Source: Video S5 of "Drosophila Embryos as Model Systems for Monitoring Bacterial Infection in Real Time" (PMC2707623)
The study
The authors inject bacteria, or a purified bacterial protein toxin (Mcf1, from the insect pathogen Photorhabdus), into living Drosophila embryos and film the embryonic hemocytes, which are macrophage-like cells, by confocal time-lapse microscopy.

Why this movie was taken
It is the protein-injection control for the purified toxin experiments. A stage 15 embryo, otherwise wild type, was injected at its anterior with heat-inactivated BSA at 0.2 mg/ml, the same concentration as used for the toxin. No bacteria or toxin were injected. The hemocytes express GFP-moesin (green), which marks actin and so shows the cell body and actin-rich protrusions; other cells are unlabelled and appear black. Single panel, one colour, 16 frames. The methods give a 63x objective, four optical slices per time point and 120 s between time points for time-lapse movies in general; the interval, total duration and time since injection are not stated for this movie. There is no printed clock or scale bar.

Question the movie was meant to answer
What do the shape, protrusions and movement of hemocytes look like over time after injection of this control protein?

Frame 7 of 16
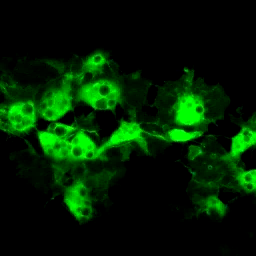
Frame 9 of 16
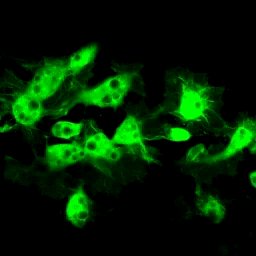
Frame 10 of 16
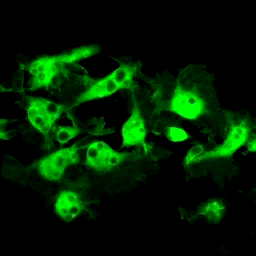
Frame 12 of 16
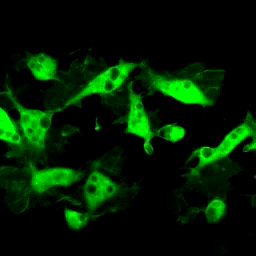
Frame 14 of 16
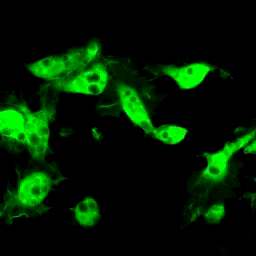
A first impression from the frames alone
Three hemocytes converge on one contact point and then let go of it together. In frames 10-12 the vacuole-rich cell's front, a narrow process from the end cell and the large cell's lamella all meet at nearly the same place. The vacuole-rich cell's rear tail also reaches the outermost cell. Between frames 12 and 13 the long tail is released and the vacuole-rich cell shortens. In the same step the end cell's process and the large cell's near edge withdraw, and the large cell's lamella shrinks. Pairwise hemocyte collisions are known to build tension and then release it. Near-simultaneous release among three cells and a rear tether suggests a mechanically connected chain, where one detachment unloads the others. The notes describe these retractions one cell at a time, not as one event. That tension links them is inference.

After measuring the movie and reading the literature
Three blood cells touch; only one lets go
In one event, three fly blood cells touch at one spot and then one of them pulls free while the other two stay joined by a thin link, which fits ordinary bump-and-separate behaviour, although films this slow cannot test whether tension links the cells.

The tests that would show a tension-linked chain, fast imaging and cutting a link, cannot be run on this movie, so mechanism is untested. What follows is one event in three cells.

Hemocytes spread out from a crowded row, and in frames 10-12 a vacuole-rich cell (V), a process of an end cell (E) and the lamella of a large cell (L) meet. Thin sheets join all three at low grey levels; depth is unknown. Between frames 12 and 13 L loses its faint links to both V and E. The V-L gap grows from 22.5 to 43 pixels, V's front retreats 17 pixels, and V shortens and loses its thin tail. Drift is negligible. So two of three links go in one step, which is the part the first reader had right.

The third does not: V and E remain linked in frame 13 at the three lowest levels, and E's tip stays beside V and touches it again later. L was already shrinking one step earlier, when its brighter contact with E also opened. V moves towards its tail and not away from it. The meeting point lost 28% of its area at this step, the rest of the field 32%.

Some measurements lean the other way. The gap between the bright parts of V and E briefly widens from 10 to 17.5 pixels. At the lowest grey level this step is the only one in which a cluster breaks into three or more parts, though other levels give other steps. Retracting patches are grouped in space more than shuffled timing predicts (p=0.034 and 0.002). But a single retracting cell fills several tiles, and the cluster count also finds breaks in toxin-frozen cells, so neither establishes coupling. By eye, neither motile comparison movie shows a clear three-cell release.

The best explanation is ordinary contact and withdrawal. Paired hemocytes are known to build tension and retract together (PMC4398973), in tens of seconds, well below the likely two-minute interval. Clumps of three or more are already recognised (PMC8321020). What remains new is only the presence of a third cell, without a shown effect.

The paper describes this movie simply as normal morphology and dynamics, and none of its six figures shows stills from it. Interest is low.

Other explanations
1. Unrelated retractions in the same interval: about 12%. For: 14-25% of tiles retract strongly at every step from 10->11. Against: V and L part where they touched; retractions are spatially grouped.
2. Three-cell chain in which one release unloads the others: about 6%. The tests it needs (cutting a link, 5-10 s imaging) cannot be run. For: common contact, 2 of 3 links lost in one step, V shortens, the cluster breaks into 4 parts at level 12. Against: V-E persists, E's tip moves only 3-4 px, L's loss and bright L-E opening precede it, V moves towards its tail.
3. Focus or display artefact: about 2%. Against: no drift, steady saturation. For: clipped background, level-dependent links.
Separate caveat: tips may lie at different depths without real contact; one flat view cannot exclude it.

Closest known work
Nearest: PMC4398973 (opened at passages). Colliding Drosophila embryonic hemocytes couple actin networks, build lamellar tension and retract simultaneously on separation; laser cuts show enhanced recoil. Same: cells, contact, release. Differs: pairs, fast imaging, force tests. Left as new: only that a third cell is present, with no shown effect.
PMC8321020 (opened at passages). Embryonic macrophage clumps of three or more cells occur and are excluded from analysis. Same: multi-cell contact. Differs: their release is not analysed.
PMC5988567, PMC4509518, PMC11802916: seen in search results only, not opened.

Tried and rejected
Release of all three links at once: only 2 of 3 faint links are lost. Recoil of E: 3-4 px, then advance. Tail snapping V forward: V moves the other way. Node-specific retraction burst: not at 12->13, although the node did exceed the rest at 11->12. Drift or saturation. The shuffle test favoured spatial grouping but cannot tell one large retracting cell from several coupled ones. The cluster-break count failed its negative control: frozen cells also 'break'. Vacuole fiducials were too patchy, so threshold-dependent centroids were used.

